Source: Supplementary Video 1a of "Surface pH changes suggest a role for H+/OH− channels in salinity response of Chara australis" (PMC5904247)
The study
The authors image pH in the medium around giant internodal cells of the salt-sensitive alga Chara australis, in artificial fresh water and in saline, to follow up earlier electrical recordings of salt-stressed cells.

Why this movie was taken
It follows the outer surface of one cell during salt exposure. The cell lies in artificial fresh water with 50 mM NaCl and 10 µM FITC-dextran 70 (green). The dye is in the external medium and is too large to enter the cell wall; it is brighter at higher pH and darker at lower pH. It shows relative changes, not exact pH, and its response flattens above about pH 7.5. Single confocal fluorescence panel, no bright field, ×10 objective. Filming starts 77 min after saline was added; the printed clock starts at zero and runs to about 44.5 min. The 70 frames average about 39 s apart. Scale bar 200 µm according to the video caption (a figure apparently from the same series gives 100 µm).

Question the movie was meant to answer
Does pH at the cell surface vary in space or time during salt exposure, and if so, where and how?

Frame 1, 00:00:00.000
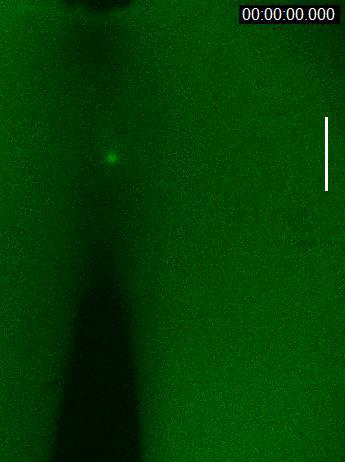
The subject is a giant internodal cell of Chara, a single cylinder with a cell wall, a thin layer of streaming cytoplasm and a large central vacuole. In healthy, illuminated cells, the plasma-membrane proton pump exports H⁺ and acidifies parts of the surface, while alkaline bands form where H⁺ enters or OH⁻ leaves, probably through channels. The pump also maintains the negative membrane voltage that powers transport. High Na⁺ challenges this balance, and electrical work on salt-stressed Chara suggests that H⁺/OH⁻ conductance rises as the pump fails. This experiment asks whether such fluxes appear as pH patches in the medium at the cell surface.

After 77 minutes in saline, the cell excludes FITC-dextran and appears as a dark, tapering body. The taper probably reflects the optical plane leaving the curved or tilted cell, with dye-filled medium over its surface farther along. Medium beside and above the cell is dimmer than medium farther away, which fits mild surface acidity, although dye exclusion by the cell within the optical slice could also dim it. One compact spot, a few tens of micrometres wide, stands out over the cell surface. It may be a local alkaline site, but a fluorescent particle is possible; one frame cannot distinguish them. No broad alkaline band is evident.

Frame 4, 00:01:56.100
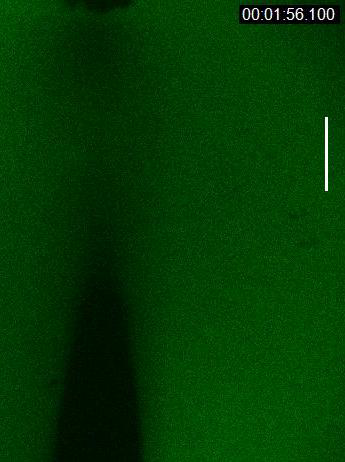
The cell surface appears to host a small alkaline patch that switches off within about two minutes. The spot from the first frame stays in place and remains bright at 39 s, when a weaker second spot shows nearby, some tens of micrometres away. Both are faint by 77 s and gone by 116 s, while the cell outline barely moves.

H⁺, OH⁻ and small buffers diffuse across such a distance within about a second, so a pH patch that persists over successive frames needs continuous local flux. Its loss would mean the flux stopped. Probably a cluster of H⁺/OH⁻ channels opened and then closed, letting H⁺ in or OH⁻ out. The fixed position and the second spot weaken the drifting-particle explanation, but a particle that settled and then left is not excluded. The surrounding medium dims slightly across the whole field, so that change cannot be assigned to surface acidification; bleaching could contribute.

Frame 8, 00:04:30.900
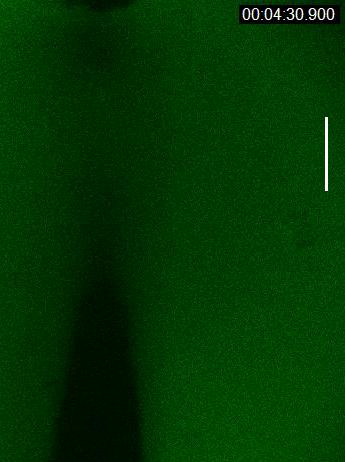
The cell surface appears to produce another brief alkaline event, again confined to a small patch rather than a band. The site is silent at 2:34.8, bright at 3:13.5 over the part of the cell lying beyond the dark taper, much weaker at 3:52.2 and undetectable by 4:30.9. It therefore rises within one 39 s interval and is lost over the next two.

The residual glow probably reports a reduced but continuing H⁺ influx or OH⁻ efflux, because an abandoned patch would have dispersed long before. Fewer open channels would explain the fading, though a changing driving force could too. The patch stays in place as it dims and the cell outline holds steady, which argues against a drifting particle or focus shift. A particle that settled briefly is still possible.

In other work, salt-stressed Chara shows noisy membrane voltage attributed to transient H⁺/OH⁻ channel opening; this event could be an optical counterpart, but no voltage is recorded here. The surrounding medium shows no clear new pH zone.

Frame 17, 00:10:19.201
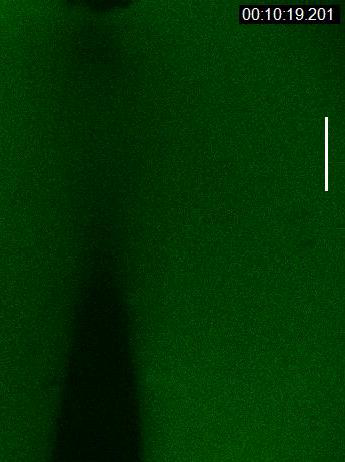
The cell surface fires further brief, localised alkaline events, first over the cell beyond the dark taper and then along one flank. A faint glow at 5:48.3 is followed at 6:27.0 by a clear small spot slightly to one side, and both are gone by 7:05.7, so each lasts little more than one 39 s interval. The most likely cause is again a small group of H⁺/OH⁻ channels opening and closing, so that most of the membrane stays silent while single sites switch on intermittently.

After about two quiet minutes, two separate sites light up at 9:40.5 beside the same flank, one near the taper's tip and one farther back. By 10:19.2 the nearer one is almost gone and the other has faded to about half and spread along the flank, which fits a closing channel cluster whose alkaline medium is dispersing. Repeated appearance over or against the cell, with none seen in the open medium, favours a membrane source over stray particles, though each spot alone could still be debris.

The medium also dims gradually, far from the cell as well as near it, which fits bleaching better than local proton pumping; slow bulk acidification is not excluded. No stable band has formed.

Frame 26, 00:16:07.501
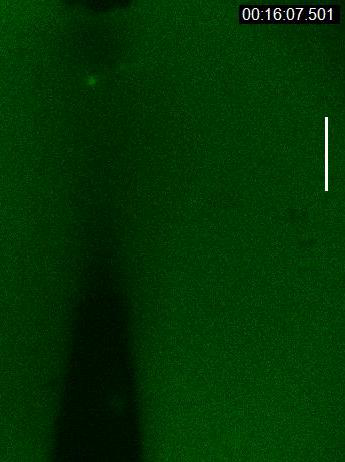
The cell surface becomes more active, with separate alkaline sites switching on in turn and following different time courses. The flank sites of the previous interval are silent by 10:57.9. One site just beyond the dark taper is bright at 11:36.6 and gone by 12:15.3, and the surface then stays quiet for more than a minute. At 14:11.4 two faint sites appear: one close to that earlier position but not on it, and another much farther along the cell. The farther site becomes a broad, bright patch within 39 s, peaking at 14:50.1, then loses strength steadily at 15:28.8 and 16:07.5 without moving.

A fast rise and slower decline at a fixed point fit H⁺/OH⁻ channels in one membrane patch being recruited together and then closing a few at a time, and are harder to explain by a passing particle. Why these patches activate is unknown; local membrane or wall differences are possible.

A faint, diffuse glow within the dark body at 15:28.8 and 16:07.5 is probably another surface site out of focus, since the dye should not enter the cell. There is still no band.

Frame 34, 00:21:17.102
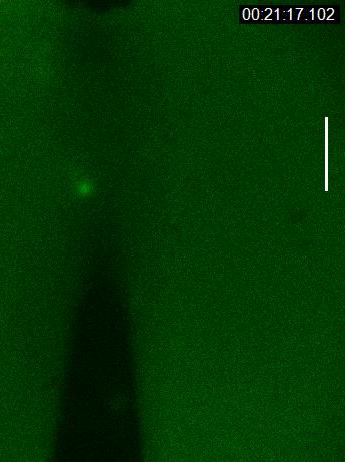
The cell surface now sustains one alkaline site far longer than any before, while weaker sites come and go around it. At 16:46.2 three faint sites glow at new positions on the far part of the cell, and by 18:03.6 all are silent. A site beside the tip of the dark taper then goes from undetectable to bright within 39 s and holds its position to 21:17.1, dimming only late. More than 2.5 min at one point implies continuous H⁺ influx or OH⁻ efflux, probably through a channel cluster that stays open longer than the others. A diffuse tail on one side suggests alkaline medium spreading or a weaker neighbouring site.

The flank point that lit at 9:40.5 near the taper's tip is active again from 18:42.3: it peaks at 19:21.0 as a short streak pointing into the medium and is nearly gone by 21:17.1. Reuse of one point after a silent gap favours a fixed surface source over particles.

The glow within the dark body falls to about half by 18:03.6 and then recovers, as an out-of-focus alkaline site would and fixed autofluorescence would not.

The dim, probably acid layer along both flanks has also weakened: medium there has brightened relative to remote medium since the start while the cell outline has hardly moved. Net acid export near the surface is probably falling.

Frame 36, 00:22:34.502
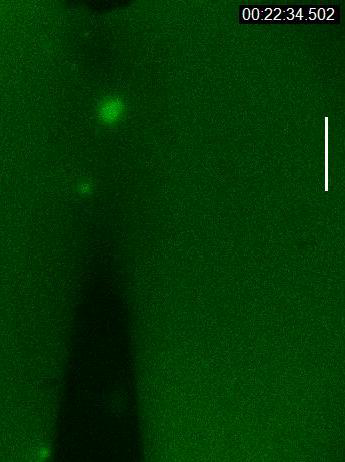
The cell surface switches on two new alkaline sites while the long-lived one weakens, so its patches seem to be controlled separately. At 21:55.8 the site beside the taper's tip is the only clear one outside the dark body, and it is dimming. By 22:34.5 it has about half its peak strength and has lost its diffuse tail, which fits a reduced H⁺ influx or OH⁻ efflux after nearly four minutes at one point.

Within the same 39 s, a much wider, brighter patch appears farther along the cell, and a compact one appears on the flank of the dark body. The wide patch probably reflects a stronger flux or several neighbouring channel clusters; the dye's flattening response could hide a still higher pH at its centre.

Membrane voltage is normally nearly uniform over such short distances in Chara, so opposite changes at neighbouring sites suggest local channel gating rather than a cell-wide voltage shift alone. Newly arrived particles remain possible until these two sites are seen to persist or fade in place.

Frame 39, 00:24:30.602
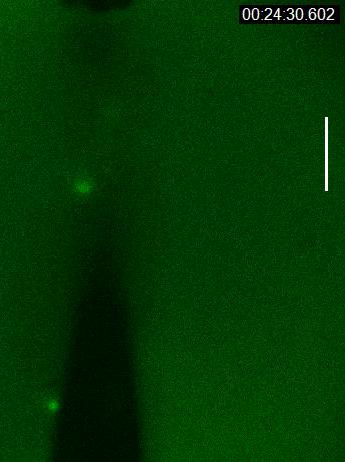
The cell surface shuts down its widest alkaline patch while reactivating the long-lived site beside the taper's tip. That site is still weak at 23:13.2, but it is brighter and broader at 23:51.9 and remains lit at 24:30.6, centred only a few micrometres away. Its H⁺/OH⁻ channels probably reopened, or close neighbours joined them.

The wide patch shrinks in place, is weak by 23:51.9 and nearly undetectable by 24:30.6. Fainter glows around it at 23:13.2 largely vanish within 39 s, suggesting several separately gated clusters in that region. Fading in place argues against a passing particle.

On the flank, the earlier site is faint at 23:13.2 and barely detectable by 23:51.9; a new one lights up nearer the taper's tip at 24:30.6. A particle drifting between these positions cannot be excluded. The opposite flank shows only a brief diffuse glow at 23:51.9.

The glow within the dark body also falls to about half by 23:51.9, again more like an out-of-focus surface site than fixed autofluorescence. No band has formed.

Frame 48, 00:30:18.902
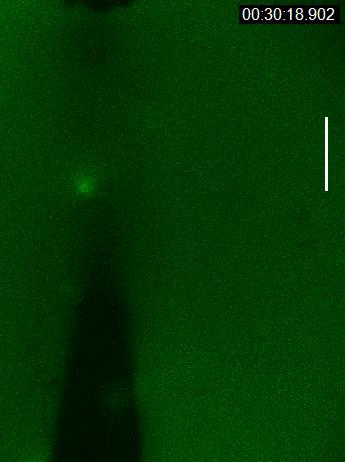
The cell surface reaches its busiest state so far and then pairs one continuous alkaline site with short-lived ones. At 25:48.0 five sites are lit together: the one beside the taper's tip, a compact one beyond it that is bright at 25:09.3 and gone by 26:26.7, and three on the flanks. The taper-tip site has lasted, with fluctuations, for over 11 min. It has a second lobe at 26:26.7, and a neighbour is lit beside it at 29:01.5 and 29:40.2 but not at 30:18.9, so this membrane region probably holds several H⁺/OH⁻ channel clusters.

Between 25:48.0 and 26:26.7 one flank site brightens while two others, one on each flank, fade in place, supporting local gating. The brightening site dims by 27:05.4, is undetectable at 27:44.1 and 28:22.8 and is bright again at the same point at 29:01.5. On the opposite flank, the point already active at 9:40.5 and around 19:21.0 lights for a third time at 27:44.1 and 28:22.8. Such recurrence suggests fixed membrane sources and makes drifting particles unlikely.

A diffuse glow strengthens again within the dark body, probably an out-of-focus site. If these are H⁺ influx sites, each leak would partly short-circuit the pump, but no voltage is measured here. There is still no band.

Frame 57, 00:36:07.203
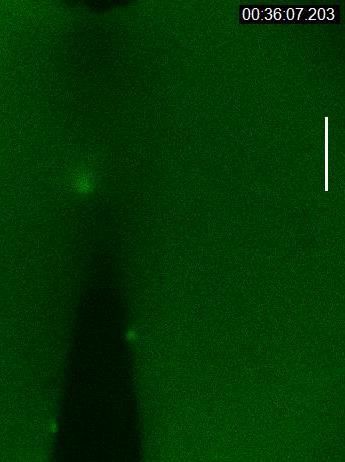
The cell surface keeps its dominant alkaline site going while new sites switch on along both flanks. The site beside the taper's tip is still lit after more than 17 min. It gains a diffuse fringe at 33:32.4, broadens and brightens at 34:49.8, then dims by 36:07.2 without leaving its place. This probably reflects changing numbers of open H⁺/OH⁻ channels within one membrane region; an inert stuck particle should not fluctuate this way, though a small attached organism altering local pH remains possible.

One flank site goes from barely detectable to bright between 33:32.4 and 34:11.1, then holds its position for about two minutes. Another lights up on the opposite flank by 34:49.8 and is weaker by 36:07.2. Both glows hug the cell edge, consistent with a membrane source whose alkalinity is diluted and buffered close to the wall.

Fainter sites appear briefly elsewhere, and the glow within the dark body fades by 33:32.4. Activity therefore stays patchy, with no band.

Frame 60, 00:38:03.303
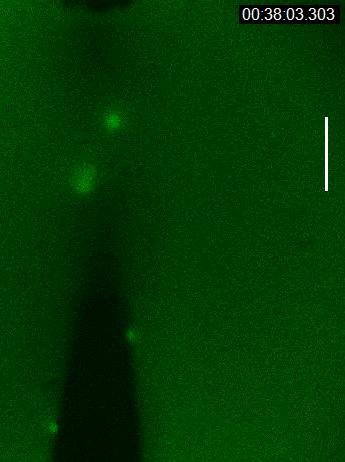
The cell surface recruits another alkaline site without shutting any down, so four separate sites are now active together. The new one, farther along the cell than the dominant site, is undetectable at 36:45.9, compact and bright by 37:24.6, and slightly weaker but unmoved at 38:03.3. It lies within the area of the wide patch that faded about 14 min ago, so this membrane region may have reactivated. The medium between the two sites stays dim, so each probably has its own H⁺ influx or OH⁻ efflux. A newly settled particle remains possible until clearer fluctuation is seen.

The dominant site, lit for more than 19 min, spreads from a compact core into a broader, two-lobed patch. Its centre does not brighten much, suggesting that neighbouring channels opened rather than that flux rose at one point.

Both flank sites persist; the one that had weakened by 36:07.2 recovers, while the opposite one changes little. Some sites thus last for minutes, which probably reflects longer-lasting channel opening, though attached particles could also persist. No patches have merged into a band.

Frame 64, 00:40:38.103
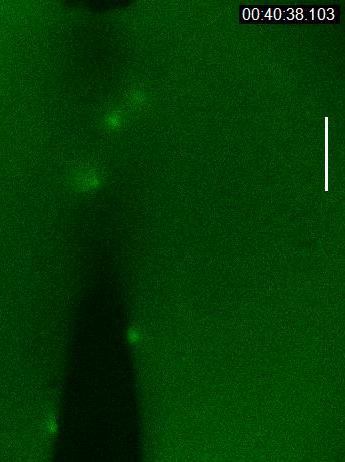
The cell surface adds a fifth alkaline site while activity shifts within and between the existing ones. The dominant patch, lit for about 22 min, fades to a diffuse glow by 39:59.4. A compact core then lights up at its edge by 40:38.1, within one 39 s interval. Probably some H⁺/OH⁻ channels closed and a neighbouring cluster opened, which supports several clusters in this region rather than one fixed source.

The new site appears at 39:59.4, farther along the cell, and stays in place at 40:38.1. The compact site beside it holds its position but loses about 40% of its strength between 37:24.6 and 39:59.4 before rising slightly, which makes an inert attached particle unlikely there.

The flanks also change independently: one site flares into an elongated double spot at 39:20.7 and then weakens, while the opposite one gradually brightens. A cell-wide change in voltage or pump rate would not readily explain these opposite trends; local gating would. The sites remain separate, with no band.

The whole medium, even far from the cell, has brightened by about a tenth since 36:45.9. Bleaching cannot do this; bulk alkalinisation or a change in illumination could.

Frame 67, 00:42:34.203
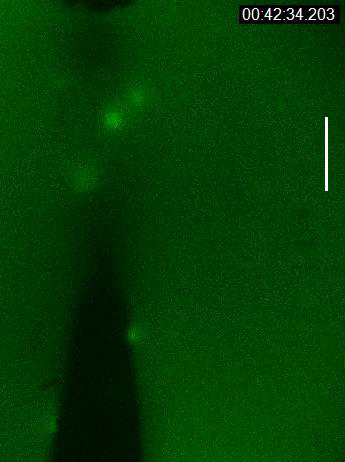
The cell surface shifts its alkaline activity along the cell: the dominant region weakens while the two sites beyond it strengthen. The compact core that lit at the dominant patch's edge is gone by 41:16.8, so that opening lasted under about 80 s. The diffuse glow it leaves, at a site active for nearly 24 min, changes little afterwards, probably because fewer H⁺/OH⁻ channels remain open there.

The next site along, which had been declining until 39:59.4, now gradually brightens and broadens in place. A fall followed by a rise at one point fits a changing H⁺ influx or OH⁻ efflux better than a particle. Its newer neighbour peaks at 41:55.5, then eases slightly.

On the flank, the site farther from the taper's tip swells outward at 41:16.8, is more compact by 41:55.5 and drops to about half its strength 39 s later, while the opposite one fades more gently. Such different time courses again favour local gating. The sites remain separate, with no band.

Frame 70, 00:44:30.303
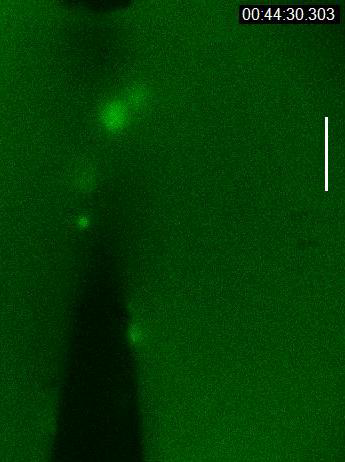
The cell surface ends the recording still redistributing its alkaline activity. The site farther along the cell, fairly steady at 43:12.9, becomes about 40% wider but only slightly brighter by 43:51.6 and stays broad at 44:30.3, while its neighbour changes little. This probably reflects extra H⁺/OH⁻ channels opening nearby, though the dye's flattening response could hide a higher central pH. The long-lived region is now only a diffuse glow after almost 26 min.

A compact site lights up nearer the taper's tip at 43:51.6 and holds its position 39 s later; two frames cannot exclude a particle there. Its sharpness probably means the membrane lies closer to the focal plane, so patch width partly reflects depth. One flank site persists, with a weak new spot beside it, while the opposite one is reduced to a trace.

Over the whole movie, activity shifts from rare, brief spots to several concurrent, longer-lasting sites, with no band formed. The dim layer beside and over the cell has also weakened relative to remote medium, which suggests less net acid export. Together these fit growing H⁺/OH⁻ conductance with a weakening pump under salt stress, although without voltage, channel-blocker or salt-free data here, the channel explanation and its link to salt remain inference.

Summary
A Chara internode pumps H⁺ out to power its membrane voltage, while H⁺ influx or OH⁻ efflux makes the outer surface locally alkaline. In this cell, 77 min into salt exposure, FITC-dextran reports that balance as small alkaline patches. Early activity is sparse: a lone site at clock 0 is gone by 1:56, brief sites follow at 3:13 and 6:27, and two flank sites light at 9:40. From 14:11 almost every frame has at least one active site. The longest-lived appears after 18:03 beside the dark taper's tip, fluctuates, and is only a diffuse glow by 44:30. One flank point lights three separate times, at 9:40, around 19:21 and around 28:00. Five sites are active together at 25:48 and again at 40:38; activity then shifts farther along the cell, where one patch widens strongly by 43:51. Steep patches lasting minutes need continuous flux, probably through H⁺/OH⁻ channel clusters gated locally. Meanwhile the dim, probably acid layer at the cell surface weakens, mostly between about 10 and 25 min, while the cell outline stays nearly steady.

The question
Yes: surface pH appears to vary in both space and time. Relatively alkaline patches, tens of micrometres wide, lie over the cell or against its flanks, and none was found in the open medium. Compare the silent surface at 13:32 with two clear sites at 24:30, five at 25:48 and the redistributed sites at 44:30. A slower, more diffuse change accompanies them: medium along one flank rises from about 0.7 to 0.9 of the remote level, which suggests falling net acid export. The movie answers where and when well, but how only partly. It has no voltage, inhibitor, salt-free or pre-salt record, so it cannot show that salt causes the patches or that channels carry the flux; particles remain possible for single brief spots. Overall medium brightness falls early and rises after 36:45, so slow absolute pH trends are unsafe. No band forms, but the field spans only about 0.6–1.2 mm, so bands elsewhere are not excluded. In other work, alkaline spots grow and coalesce into bands (PMC6820879); these sites stay separate.

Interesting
1. Sites have very different lifetimes, from under two minutes to nearly 26 min, and longer ones dominate late. In electrical work on salt-stressed Chara, voltage noise attributed to H⁺/OH⁻ channels diminishes as depolarisation continues, suggesting that more channels become active, and Zn²⁺ inhibits the noise (PMC4412000). I am moderately confident of the trend in this cell. Faster imaging of several cells with simultaneous voltage, with and without salt and Zn²⁺, would test it.

2. Active regions are reused: the taper-tip region stays active while its lobes and core change, two flank points recur, and the late wide patch overlaps the one that faded by 24:30. Some membrane or wall areas may be predisposed. Small alkaline spots in Chara have been linked to areas lacking charasomes, the membrane infoldings of acid zones (PMC6820879), and wall perforation also gives narrow alkaline spots (PMC5640205); attached microbes are another possibility. Reuse is fairly secure; the cause is a guess. Charasome, wall and bacterial staining after mapping the patches would help.

3. Neighbouring sites change in opposite directions (22:34, 26:26, 40:38), suggesting local control, perhaps by Ca²⁺ or reactive oxygen species; presoaking cells in the antioxidant melatonin prevents or delays the salt-induced voltage noise (PMC4412000). I am fairly sure of the independence and unsure of the signal. Simultaneous cytosolic Ca²⁺ or ROS imaging could test it.

